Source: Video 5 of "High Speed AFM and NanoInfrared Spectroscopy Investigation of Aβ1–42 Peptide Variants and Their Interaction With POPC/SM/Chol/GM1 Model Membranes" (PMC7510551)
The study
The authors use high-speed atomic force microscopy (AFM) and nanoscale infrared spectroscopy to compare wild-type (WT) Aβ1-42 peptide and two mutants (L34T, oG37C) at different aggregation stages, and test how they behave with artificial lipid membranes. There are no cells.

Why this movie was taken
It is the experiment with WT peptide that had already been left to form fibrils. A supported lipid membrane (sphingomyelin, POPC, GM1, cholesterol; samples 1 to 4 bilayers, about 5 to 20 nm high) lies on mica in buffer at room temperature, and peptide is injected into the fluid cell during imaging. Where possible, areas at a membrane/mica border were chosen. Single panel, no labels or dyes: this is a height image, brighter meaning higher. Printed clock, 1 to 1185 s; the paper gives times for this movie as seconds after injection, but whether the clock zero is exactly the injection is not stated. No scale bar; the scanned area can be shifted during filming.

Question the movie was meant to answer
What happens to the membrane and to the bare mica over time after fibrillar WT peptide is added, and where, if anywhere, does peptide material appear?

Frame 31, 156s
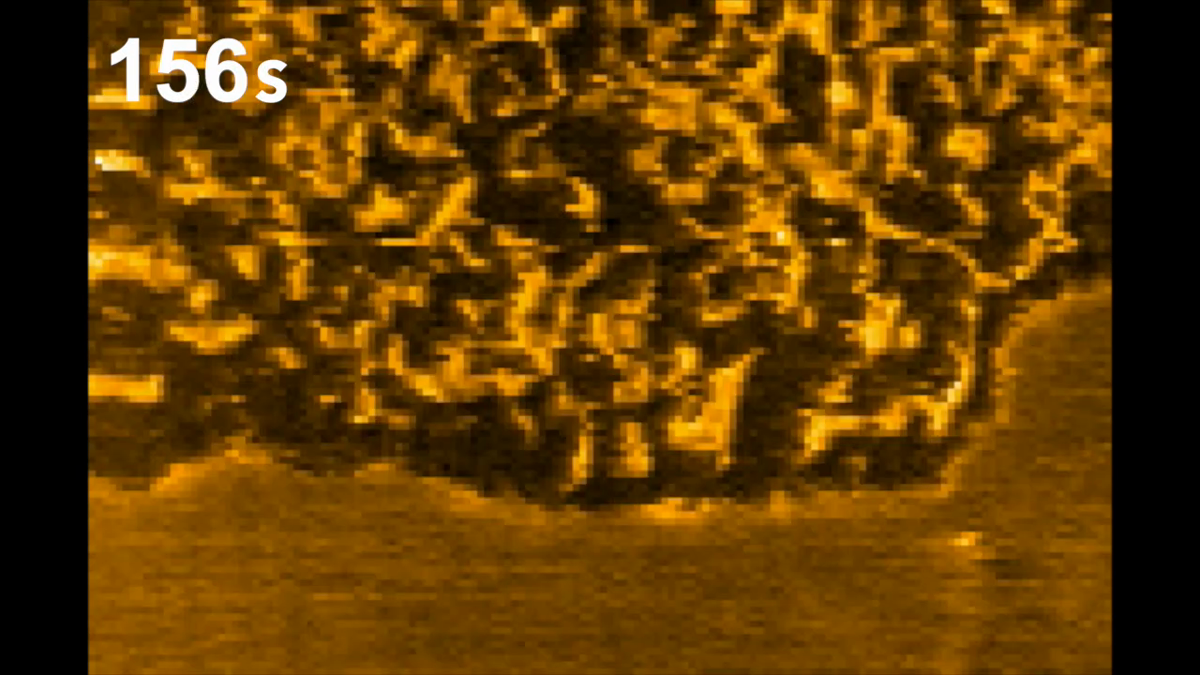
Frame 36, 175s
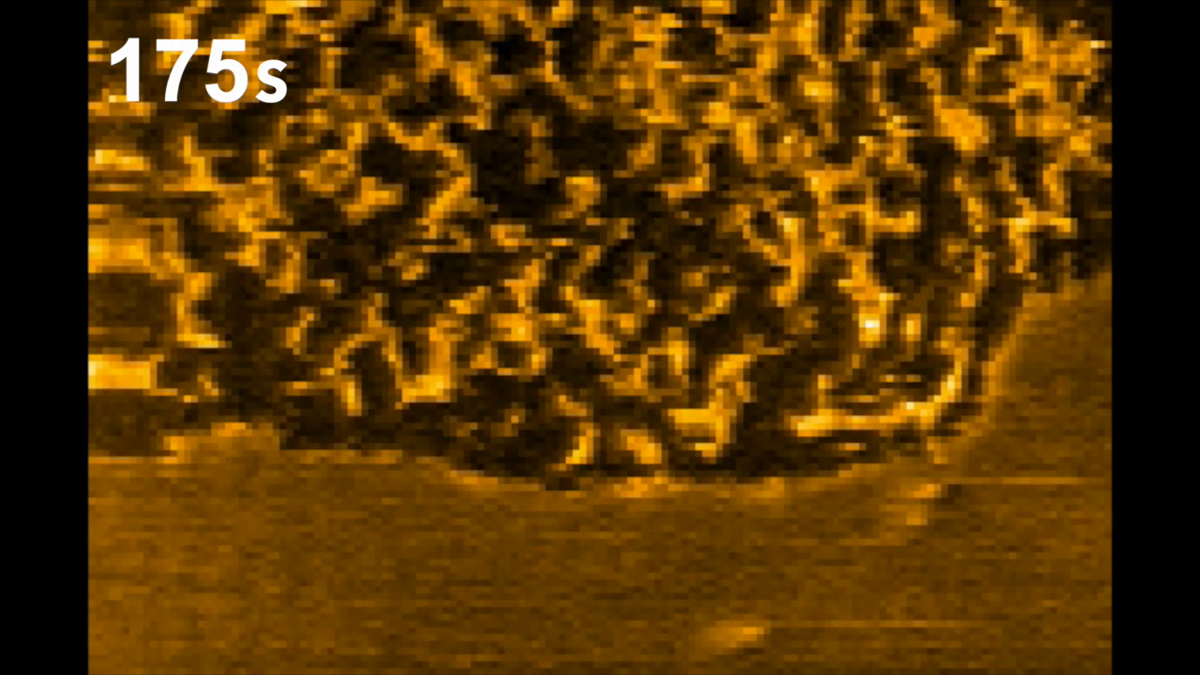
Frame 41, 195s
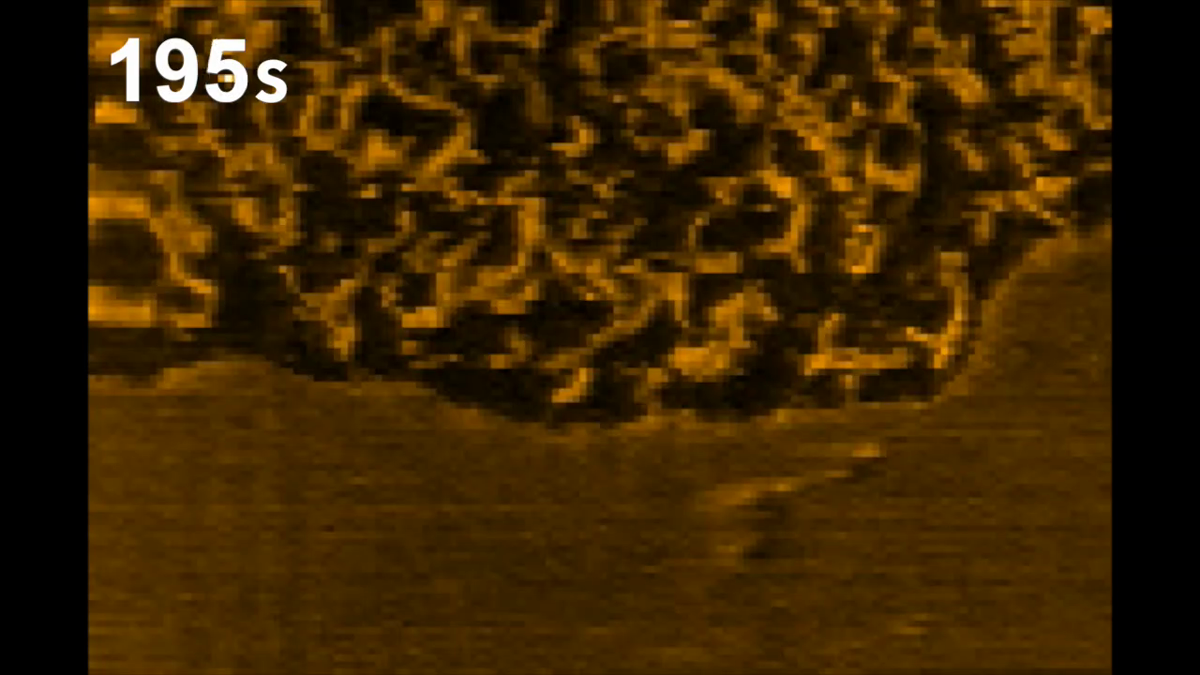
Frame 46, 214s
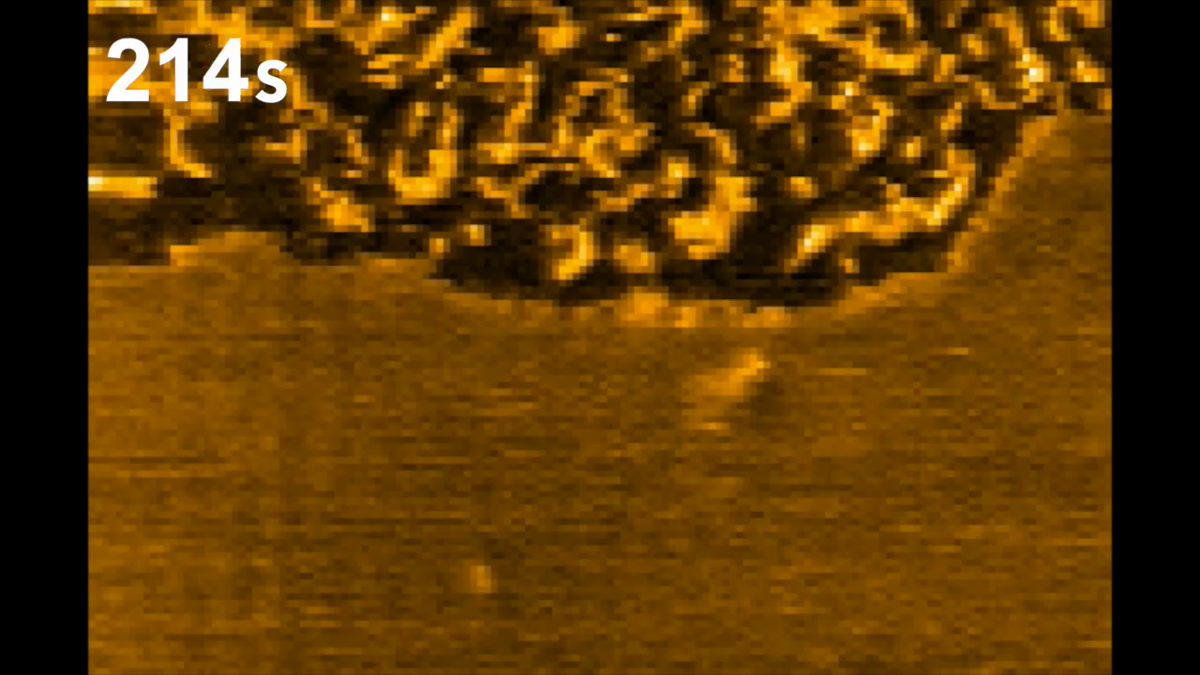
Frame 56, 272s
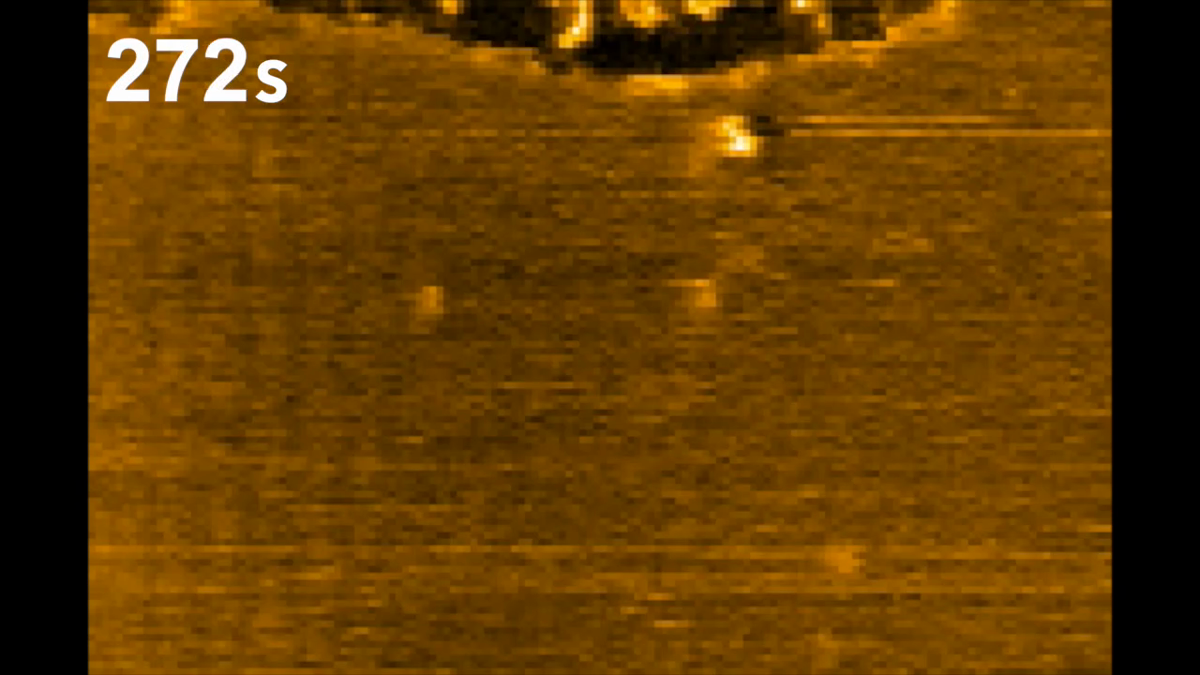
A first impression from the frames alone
The first lasting deposit sits at the tip of the pointed recess that lipid filled earlier. Seen: the bay starts as a pointed recess at 1 s and has filled to a nearly straight front by about 98 s. The deposit that later holds its place (195 to 272 s, ending as the compact clump) lies below this front by roughly the distance the front had advanced. It is also near the lateral position of the old tip. By eye, allowing for the scan shift, the match is within a few percent of the image width at 214, 234 and 272 s. The notes describe the filling and the deposit separately and do not link them. Inference: the join between old and freshly spread lipid may be a packing defect that captures peptide. Alternatively, ridges lying in the bay may have been overrun and pushed up, or lipid may have piled up there. One case could be chance.

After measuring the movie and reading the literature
Deposit lands near where a membrane notch closed
In one movie, a notch in the edge of an artificial membrane filled with lipid, and about 100 seconds later one clump appeared roughly 4 to 22 nanometres from where the notch's tip had been, but this single event, one of five lasting deposits, cannot show that the join attracted it.

What cannot be tested comes first: there is one filled recess and one clump, and none of the four other movies shows a recess that fills, in the frames sampled. Cause is therefore open.

The filling is real. Lipid advanced about 50 px at the tip by 98 s and at most 69 px by 156 s, some 20-26 nm, while the left border moved 1-5 px (scale from Fig. 8).

A clump then appears near the old tip. Chained ridge registration places it 7-35 px away, but four direct ridge registrations and the border widen that. By ridges it lies 10-34 px from the tip in 3 of 5 scans (195, 214, 272 s) and 33-57 px in the other two (234, 253 s), together about 4-22 nm. By the border, which is poorly constrained sideways, it is 36-80 px off. The first reader's match is thus confirmed as approximate, with an error comparable to the advance itself.

The timing is firm. The site stayed flat in 7 of 7 scans from 59 to 175 s, after lipid had covered it, then stood well above all control places in 5 of 5 scans from 195 to 272 s. This argues against overrun ridges and against lipid piled up during filling. A clump stayed roughly there to about 600 s. The site was flat in 6 of 6 scans measured between 777 and 1185 s.

Evidence against a special site: 4 of 5 lasting objects lie 178-600 px from the old contour, and deposits at 156 and 175 s lie 74-81 px from it. A random point falls within 35 px of the tip 0.8-2.8% of the time, but with five to eight objects the chance of at least one such match is 4-20%, and the tip was chosen afterwards. A raised tail joins the clump to the front at 234 and 253 s, so attachment at the edge would also explain its position. Evidence for: the close match in three scans, and a streak along the old right flank at 195 s.

I judge an ordinary aggregate settling near the edge most likely (about 65%) and capture by the join possible (about 12%). That the clump is peptide is inferred; a lipid particle is possible.

The paper reports a few fibres on the membrane, without the filling or this link. The nearest opened paper, PMC4281140, describes Aβ25-35 aggregates starting at existing bilayer defects. What is left as new is one deposit near an already closed front. Repeated notch closures with and without peptide, scored blind, would decide it.

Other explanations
1. Packing defect at the join captures the aggregate. For: proximity in 3 of 5 scans, persistence for minutes, a streak along the old right flank at 195 s (10 px from it). Against: one event; 234 and 253 s are 33-57 px off; 4 of 5 lasting objects off the contour; no seam visible in height; clump lost and none recaptured. About 12%.
2. Mica ridges overrun and pushed up. Against: flat in 7 of 7 scans at 59-175 s. About 3%.
3. Lipid. Pile-up during filling is disfavoured by the same flat period; a lipid particle arriving later cannot be excluded, as height images carry no chemistry and Video 1 shows bright bodies at an edge. About 15%.
4. Registration or tip artefact makes the coincidence look better than it is. For: registrations differ by up to 54 px laterally, and the tip may push a loose aggregate (streaks, departure). The clump itself is real: far above controls and moving with the scene by over 350 px. About 5% as the main cause.

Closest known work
Nearest, PMC4281140 (opened): Aβ25-35 on DOPC; layered aggregates start from edges of existing defects, described as preferential sites with poorly organised lipid; lipid particles also collect there without peptide. Same: amyloid peptide at bilayer defects. Left as new: a deposit near a front that had already closed, n = 1.
PMC7510551 (source, opened): same movie, no such link.
PMC12735085 (opened): Pep-1 targets open bilayer patch edges; different peptide, no closed front.
PMC5216700 (opened by keyword): HypF-N oligomers on phase-separated bilayers; nothing relevant returned.
PMC10456541 (abstract opening only): APP fragment at ordered/disordered boundaries.
PMC10148160 (abstract opening only): Aβ40 and packing defects.

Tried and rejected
My first estimate of 7-35 px from the tip was too narrow: direct ridge matching gives 10-57 px and border matching 36-80 px; the earlier claim that border and ridges agree held only vertically (within about 22 px), not laterally (up to 54 px apart). A general preference of deposits for the old contour: 4 of 5 lasting objects off it. Overrun ridges and pile-up during filling: site flat at 59-175 s. Permanent trap: site empty 777-1185 s. The automatic blob lists contain false blobs from clock digits and the bright rim. Positions after 272 s rest on a reference spot that itself moves (spread 17-19 px) and on a clipped clump. One late template match failed.

